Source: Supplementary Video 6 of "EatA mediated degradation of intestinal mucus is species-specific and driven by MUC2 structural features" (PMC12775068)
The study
The authors examine EatA, a protease secreted by the diarrhoea-causing bacterium enterotoxigenic E. coli, and test whether and how it acts on the intestinal mucus layer and its main protein, the MUC2 mucin, in mouse and human colon tissue.

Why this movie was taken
It is the treatment control for human tissue, paired with a movie of active EatA. A colon biopsy from a patient without intestinal disease is mounted live in a horizontal perfusion chamber at 37 °C. The control is inactivated EatA: the figure says blocked with the inhibitor PMSF, the methods say a non-catalytic mutant (H134R), so which is unsure. Confocal z-stacks are shown as computer-rendered surfaces. Cyan: tissue (Syto9 DNA stain). Red: 1 µm fluorescent beads added on top to mark the mucus surface; the mucus itself is unstained. Left panel: side view, beads applied from above. Right panel: top view. The printed clock runs from 0:00 to 22:04 (apparently min:s), 12 frames. Scale bar 50 µm.

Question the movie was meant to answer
Where do the beads lie relative to the tissue surface, and does this change over time under the control treatment?

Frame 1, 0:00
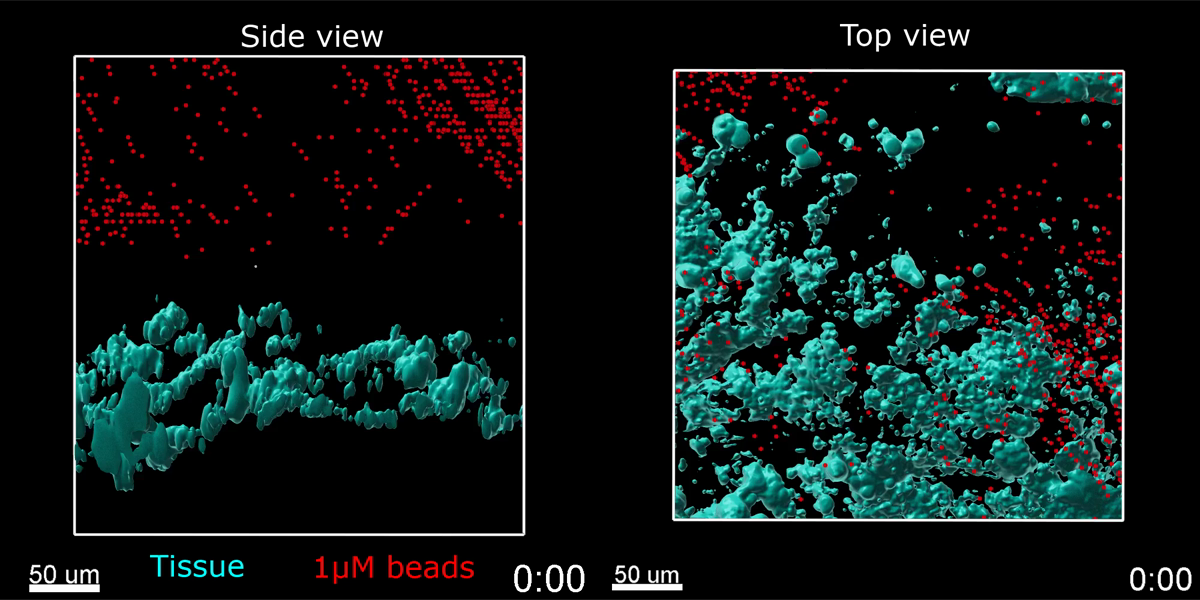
The colon epithelium keeps luminal bacteria at a distance with a layer it secretes itself. Goblet cells release MUC2, whose disulfide-linked polymers expand into a hydrated gel, and the inner part of this gel is normally impenetrable to bacteria (PMC6497544). The 1 µm beads therefore stand in for bacteria: they should rest on or in the outer gel, and their distance from the Syto9-stained tissue reports the unstained barrier between. EatA is a secreted serine protease that degrades MUC2 (PMC6897418). Here it is inactivated, so the movie tests whether the barrier holds without proteolysis.

At the start, the barrier appears intact. In the side view, all visible beads lie above the tissue, with a bead-free zone of roughly 30 µm between the lowest beads and the highest tissue, and 60 µm or more between nearly all beads and the tissue directly below them. Beads that seem to touch cells from above are only projected onto them. The beads span well over 100 µm of depth and cluster unevenly, probably because the mucus surface undulates or its looser upper part admits some beads; some may still be settling. The tissue renders as broken clumps covering less than half of the field. The same stain draws an almost continuous sheet in the paired human movie, so this biopsy is probably patchily stained, uneven or already losing surface cells. A single time point cannot show stability.

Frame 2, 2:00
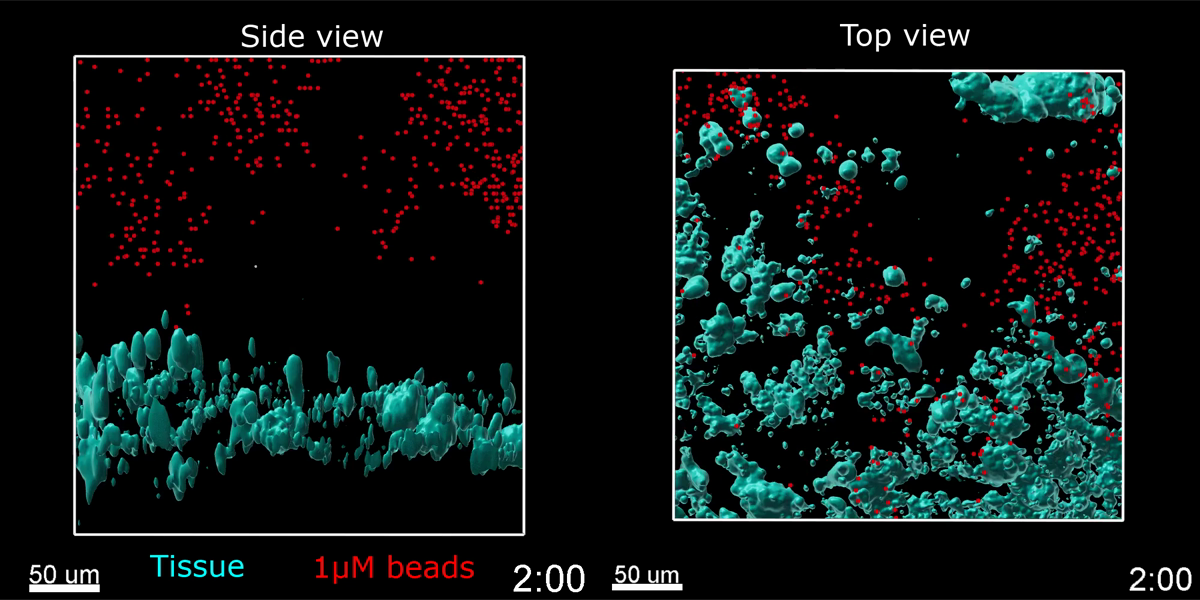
The biopsy sinks away from most of the beads, so the barrier's clearance widens over the centre and right. In the side view, the tissue there drops by about 25–30 µm, but by only some 5–20 µm on the left, probably through relaxation, settling in the chamber or drift. The main beads end roughly 80 µm or more above the cells on the right and farther still over the centre. On the left they end only about 35–40 µm above the tallest tissue.

The gap no longer looks free of beads everywhere. Three beads on the left trail down toward a tall tissue piece, and the lowest is level with it. They may have entered a thin or loose patch of gel, perhaps where mucus was torn in mounting. The projection cannot show whether they touch cells, and inactivated EatA makes proteolysis an unlikely cause.

From above, several rounded bodies shift together by about 10 µm. The beads rearrange differently, with new groups over formerly sparse areas, so many are probably still mobile in fluid or loose outer mucus. The tissue's more broken outline could reflect cell shedding or changed surface rendering.

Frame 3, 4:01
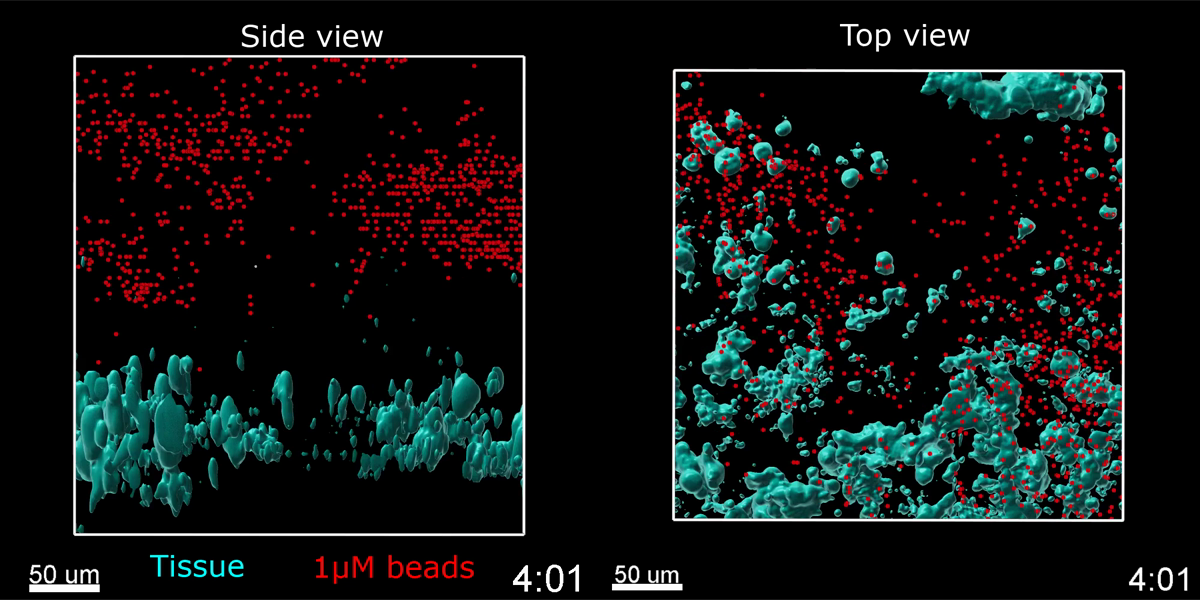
The biopsy sinks further while many more beads arrive above it, and most of the barrier's spacing holds. In the side view, the tissue drops by about 15 µm on the left and under 10 µm elsewhere. The lower edge of the beads falls by about 20 µm on the left, leaving roughly 35 µm between them and the tallest tissue. Over the centre it falls by about 60 µm, far more than the tissue, whereas the dense band on the right still ends some 80–100 µm above most cells. The beads therefore do not simply ride down with the epithelium; many are probably settling through fluid or loose outer mucus.

The rendered beads nearly double, with few above the right-hand band. Beads previously above the imaged volume have probably settled onto or into the outer mucus. Only two or three isolated beads lie near the tissue tops, so the sparse penetration noted earlier has not spread.

From above, many tissue pieces also shift together, favouring drift or relaxation. The small Syto9-positive fragments now in the gap may be shed material held in mucus, or rendering noise.

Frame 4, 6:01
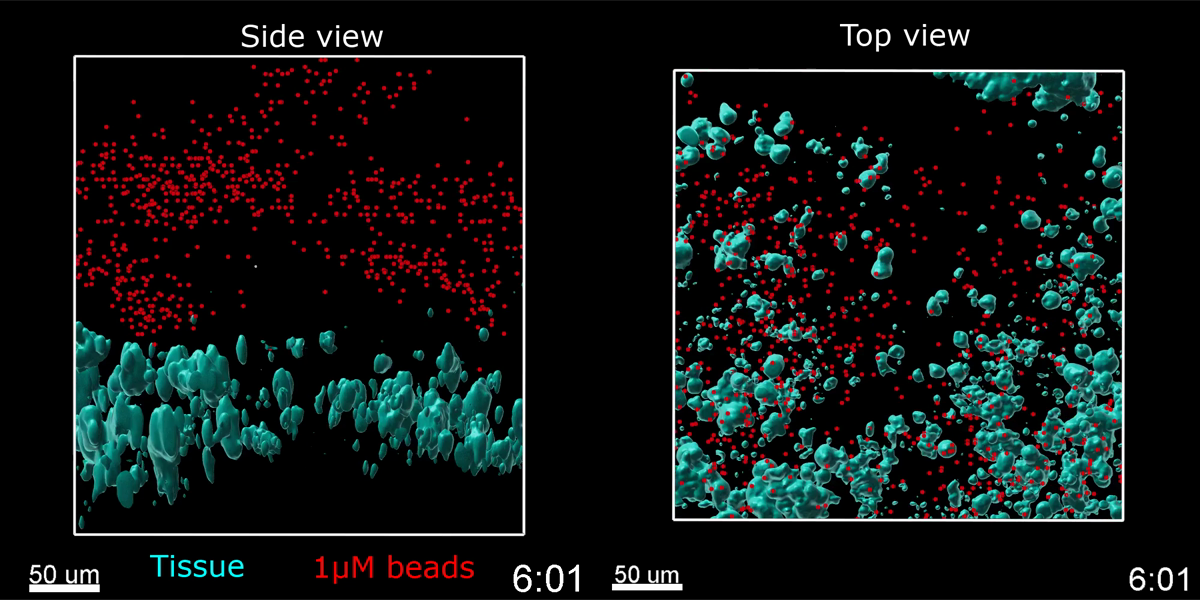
The beads move closer to the tissue, but the barrier still keeps nearly all of them above it. In the side view, the lower edge of the bead cloud drops by about 20 µm on the left and by more at the far right. The gap shrinks to roughly 10 µm or less on the left and about 30–40 µm over most of the right, although a few beads at the far right come down to the top of one tall tissue piece. Only a bead or two lies deeper than the local tissue top.

The biopsy itself rises slightly, by about 5–10 µm, so this descent is not the beads riding with it. More likely, beads are settling into loose outer mucus, or the gel is thinning locally; the thinning of the dense right-hand bead band also suggests mobility. In similar explants, beads are left to sediment into the mucus for tens of minutes (PMC3865249), so part of this approach is expected without any enzyme.

The tissue closes part of the gap itself: new rounded Syto9-positive bodies appear above it, possibly cells shedding into mucus, or cells newly stained or rendered.

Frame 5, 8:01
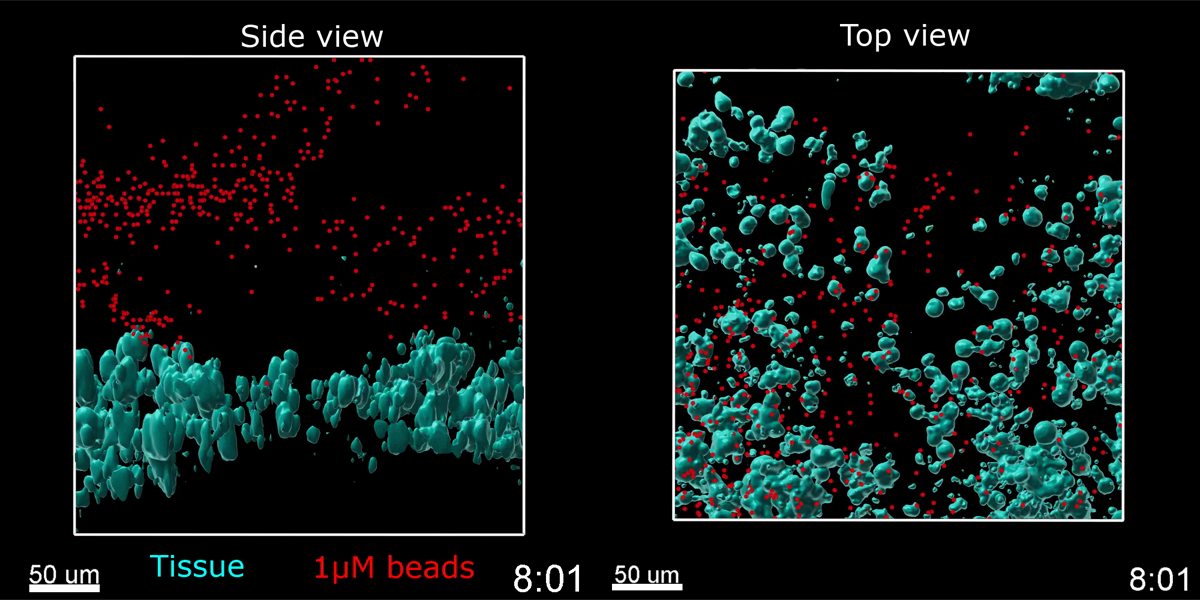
The barrier still holds back most beads, but the clearance has narrowed further and unevenly. On the left of the side view, the lowest bead cluster now reaches the tissue tops, and one bead lies deeper, among cells near the middle. It could be in a crypt opening or gap between folds; the projection cannot show contact. The central bead-free zone remains about 50 µm.

On the right, the tissue closes much of the gap: its Syto9-positive crest rises roughly 10–15 µm. From above, several rounded bodies keep their positions while neighbouring tissue fills in, so sideways drift alone is unlikely; cells may be swelling, taking up more dye or being rendered more completely. Several bodies that stood free at 6:01 no longer do, weakening my shedding suggestion.

The lower right-hand bead band disperses and beads there become fewer without a matching build-up on the tissue. Most were therefore probably mobile in fluid or loose mucus and carried away, rather than penetrating the inner gel.

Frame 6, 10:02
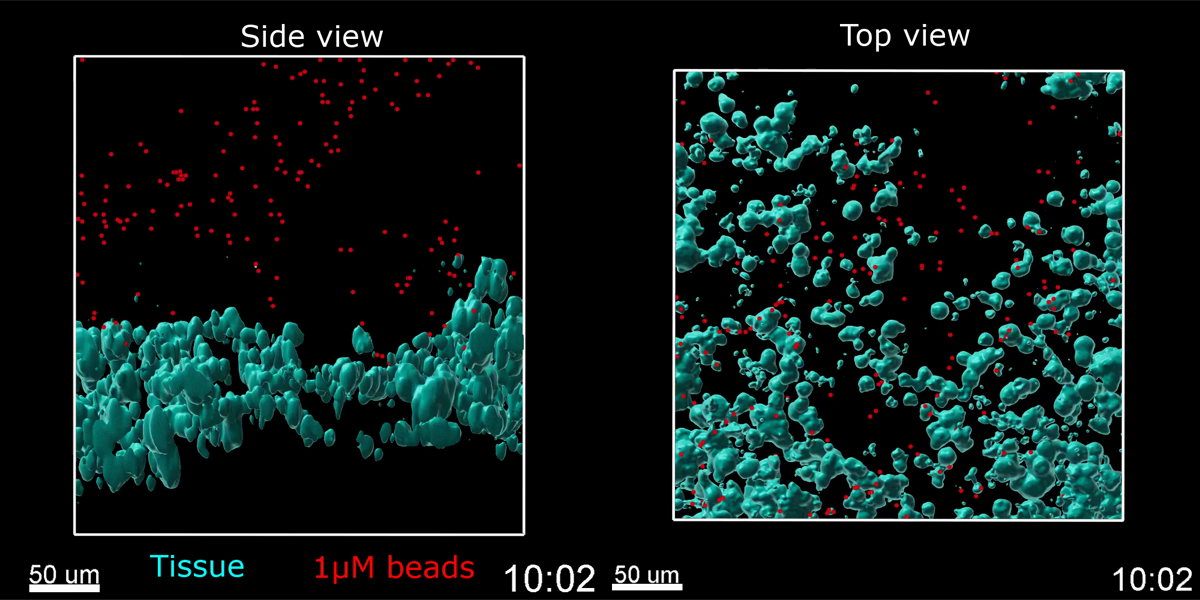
The bead layer thins sharply: well over half the beads leave the imaged volume, including most of the dense left-hand band and much of the cluster that had reached the tissue tops. No comparable bead layer builds up on the tissue, so mass penetration is unlikely. Loosely held beads were probably carried off by fluid, perhaps with detached outer mucus, though drift or missed bead detection could contribute. Most of the left-hand cluster at 8:01 therefore looks less like lasting entry into the gel, although a few beads there still lie at tissue height.

The barrier's clearance is now hard to defend on the right. The whole biopsy rises by about 10–15 µm, but the Syto9-positive crest climbs by about 50 µm, putting several beads level with it. Three more lie at the tissue surface in the neighbouring dip, where mucus may be thin. From above, most tissue bodies keep their places to within about 5 µm while gaps between them fill in, so the crest may be local folding, newly stained or rendered cells, or loosened cells, rather than sideways movement of the biopsy. With EatA inactivated, this closeness probably reflects tissue movement and uneven mucus rather than MUC2 cleavage.

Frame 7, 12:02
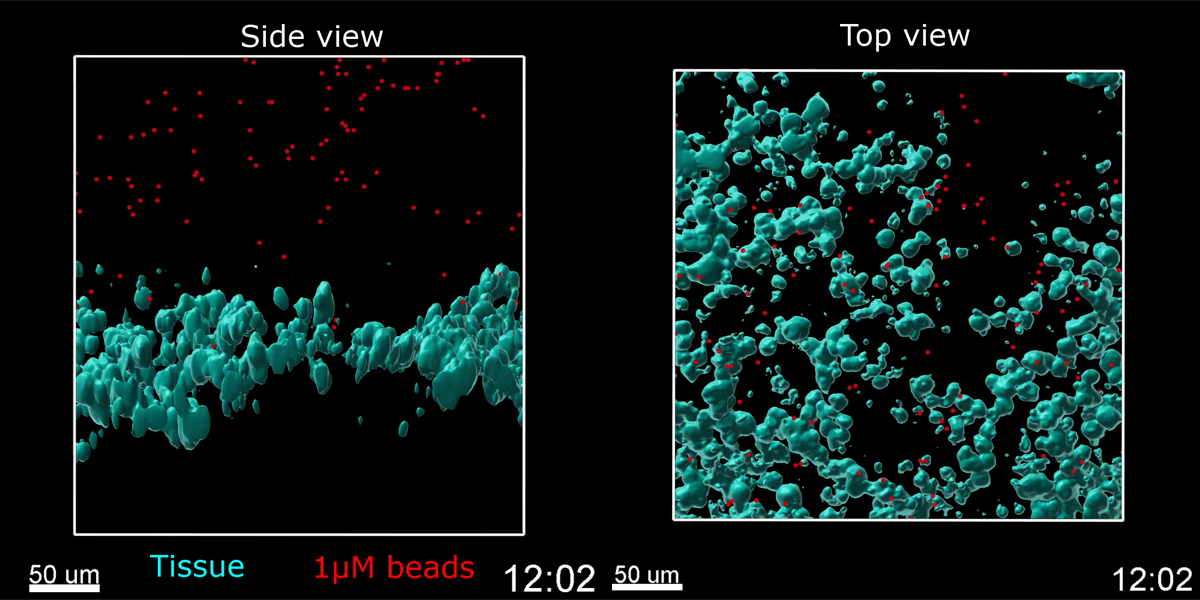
The whole colon biopsy rises toward the beads, yet the main bead cloud stays well clear. In the side view, the tissue rises by roughly 20–30 µm on both sides and the central dip fills from below; only the tip of the right-hand crest stays at about the same height. From above, many tissue bodies shift the same way by roughly 20 µm, so whole-biopsy movement or drift dominates, perhaps with some folding at the crest.

Bead numbers fall again by about 40%, and the main cloud now ends about 40–50 µm above the left-hand tissue, though nearer at the centre. No bead layer forms on the cells. Rising mucus may have pushed beads upward, or fluid may have carried them off; some may simply have left the imaged volume.

Most beads level with the right-hand crest at 10:02 are gone, so that closeness was probably transient rather than stable attachment. About eight of the remaining beads, or nearly one in ten, still overlap the tissue's height, so local gaps remain possible, but their number does not grow with inactivated EatA.

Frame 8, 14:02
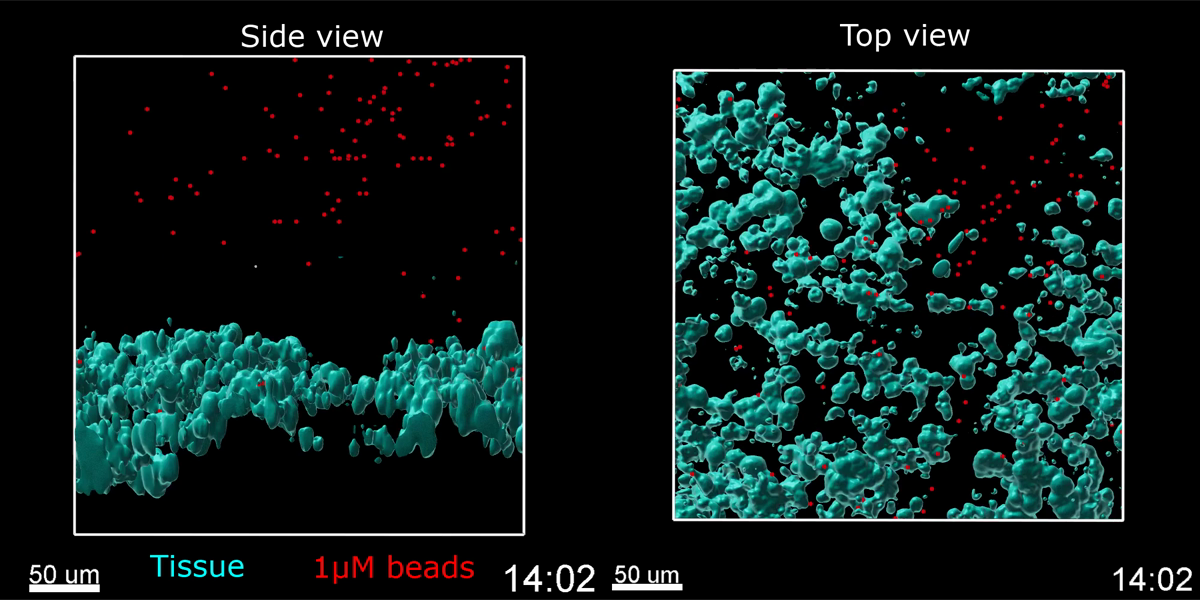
The biopsy sinks back, reversing the rise seen by 12:02, and the barrier's clearance widens over most of it. In the side view, tissue tops and base both drop by roughly 25–40 µm, while the main bead cloud stays at about its former height. The bead-free gap is now about 50–60 µm on the left and at least as wide at the centre. Beads that fail to follow the tissue down are probably suspended in fluid or loose outer mucus. Mucus secretion could add to the gap, but the tissue's descent is enough to explain most of it.

On the right, a few beads still trail down to the tissue tops, and a handful elsewhere overlap its height, so local thin spots remain possible. Their number has not clearly grown, and total bead loss has paused.

From above, beads now gather over a sparsely stained area, perhaps a dip. This up-and-down tissue movement means clearance must be judged over time: with EatA inactivated, it fluctuates rather than steadily collapsing.

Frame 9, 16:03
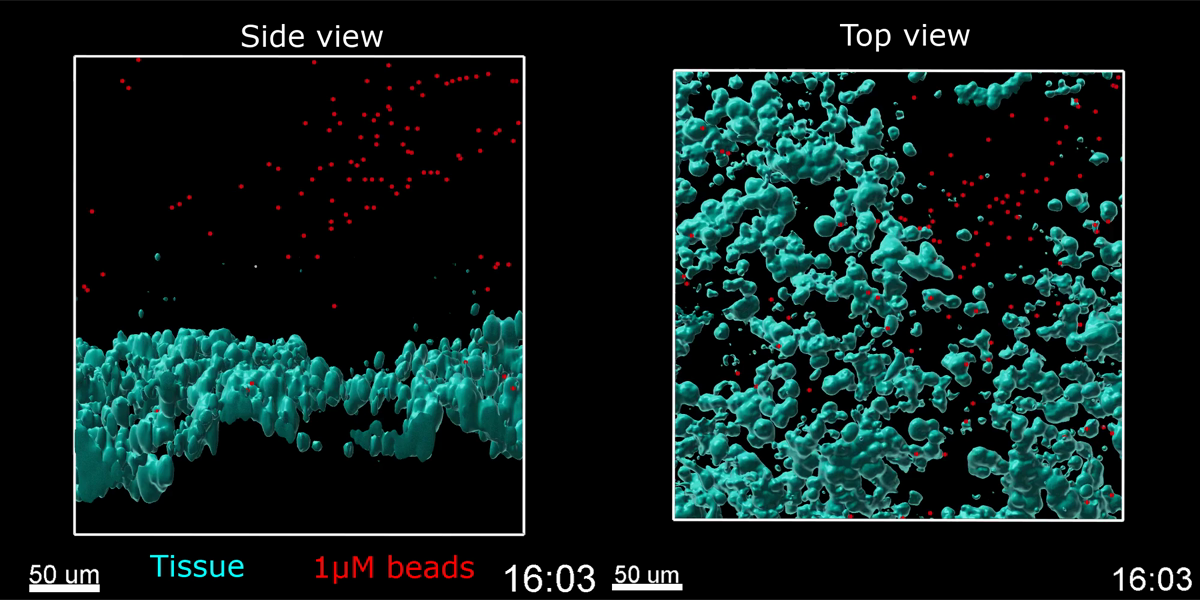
Many beads now move as though held in one soft network that slides over the epithelium and settles toward it. From above, sixteen beads spread across the right-hand half of the biopsy share the same shift of about 5 µm, while the tissue moves about 3–5 µm the opposite way. Free 1 µm beads in still water would scatter by well over 10 µm in two minutes, so shared motion points to a gel carrying them, or possibly to very even slow flow.

In the side view, tissue tops and base stay level almost everywhere, whereas matched beads sink by roughly 10 µm and the lower edge of the central cloud by about 25 µm. About 70–80 µm still separates that edge from the dip below. The few far-left beads now lie about 35 µm above the cells. Loose mucus may be compacting onto the firmer inner layer.

The trail above the right-hand tissue is gone, but three beads now lie within the tissue's height there, some 40–55 µm below the local crest, against one or two before. Two others on the left and near the middle stay at the same depth. These few are perhaps lodged in crypt openings or local mucus gaps. The total at tissue height stays at about half a dozen, so penetration remains sparse with inactivated EatA.

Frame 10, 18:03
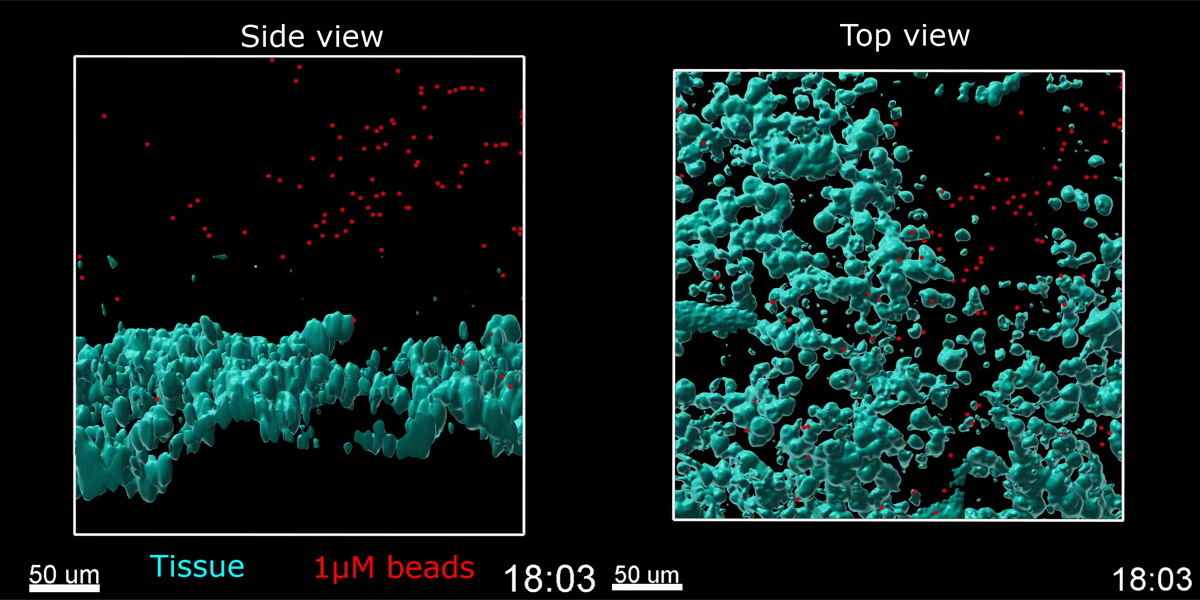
The beads continue to move as if held in a soft mucus network that is slowly sliding and settling, while the barrier still keeps most of them off the epithelium. From above, a dozen beads share one shift of about 4 µm and about as many share a slightly different one of about 3 µm, while nearby tissue moves only 1–3 µm. Neighbouring patches of gel may therefore creep at slightly different rates.

In the side view, parts of the bead cloud sink by roughly 5–10 µm while the tissue base stays level, perhaps as loose mucus compacts or drifts. The lowest far-left bead is now about 20 µm above the upper edge of nearby cells, at the margin of the field. One central bead lies at the tip of a newly raised Syto9-positive lobe. The three deep beads on the right stay within a few micrometres of their places, probably lodged in local gaps, and one more appears above them. With EatA inactivated, penetration remains sparse.

From above, a rough Syto9-positive strip some 55 µm long now enters from one margin of the field and a second, shorter one begins at another. They lie between cells that hardly move, so deeper tissue taking up dye or changed surface rendering is likelier than movement of the tissue.

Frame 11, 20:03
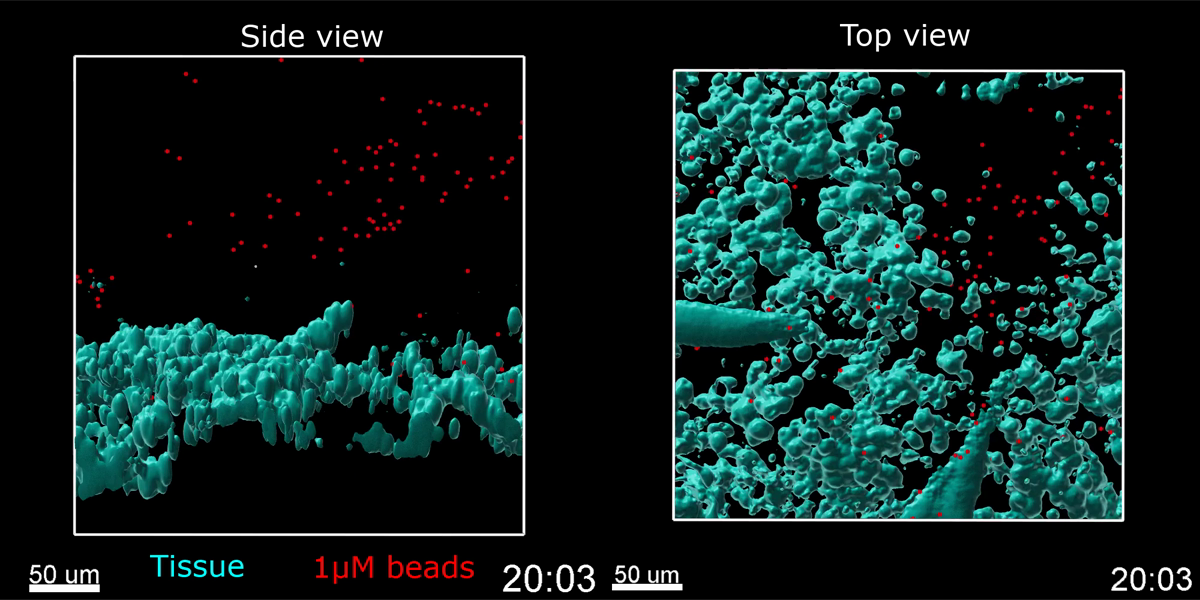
The mucus barrier still keeps most beads off the epithelium, and the beads again behave as though held in a soft, slowly sliding gel. From above, seventeen beads share one shift of about 3 µm, and a smaller set over the sparse area slides about 5 µm in another direction, against at most 1–2 µm for nearby tissue. In the side view, parts of the cloud sink another 10 µm or so. The far-left beads become a small cluster, still 15–20 µm above the cells. The central lobe rises about 10 µm with a bead still at its tip, perhaps stuck in adherent mucus.

On the right, a few more beads approach the tissue as its crest recedes, two of them at tissue height in the dip, but the three deepest right-hand beads barely move, so penetration remains sparse.

The two Syto9-positive strips become smooth, tapering bodies and lengthen by tens of micrometres between nearly stationary cells. That is too fast for growth. Beads are drawn over them from above, so they probably lie deeper than those beads. The lobe lies above the base of one strip and may be related to it, but nothing matches the other in side view, so dye accumulation in deeper folds or surface rendering are likelier.

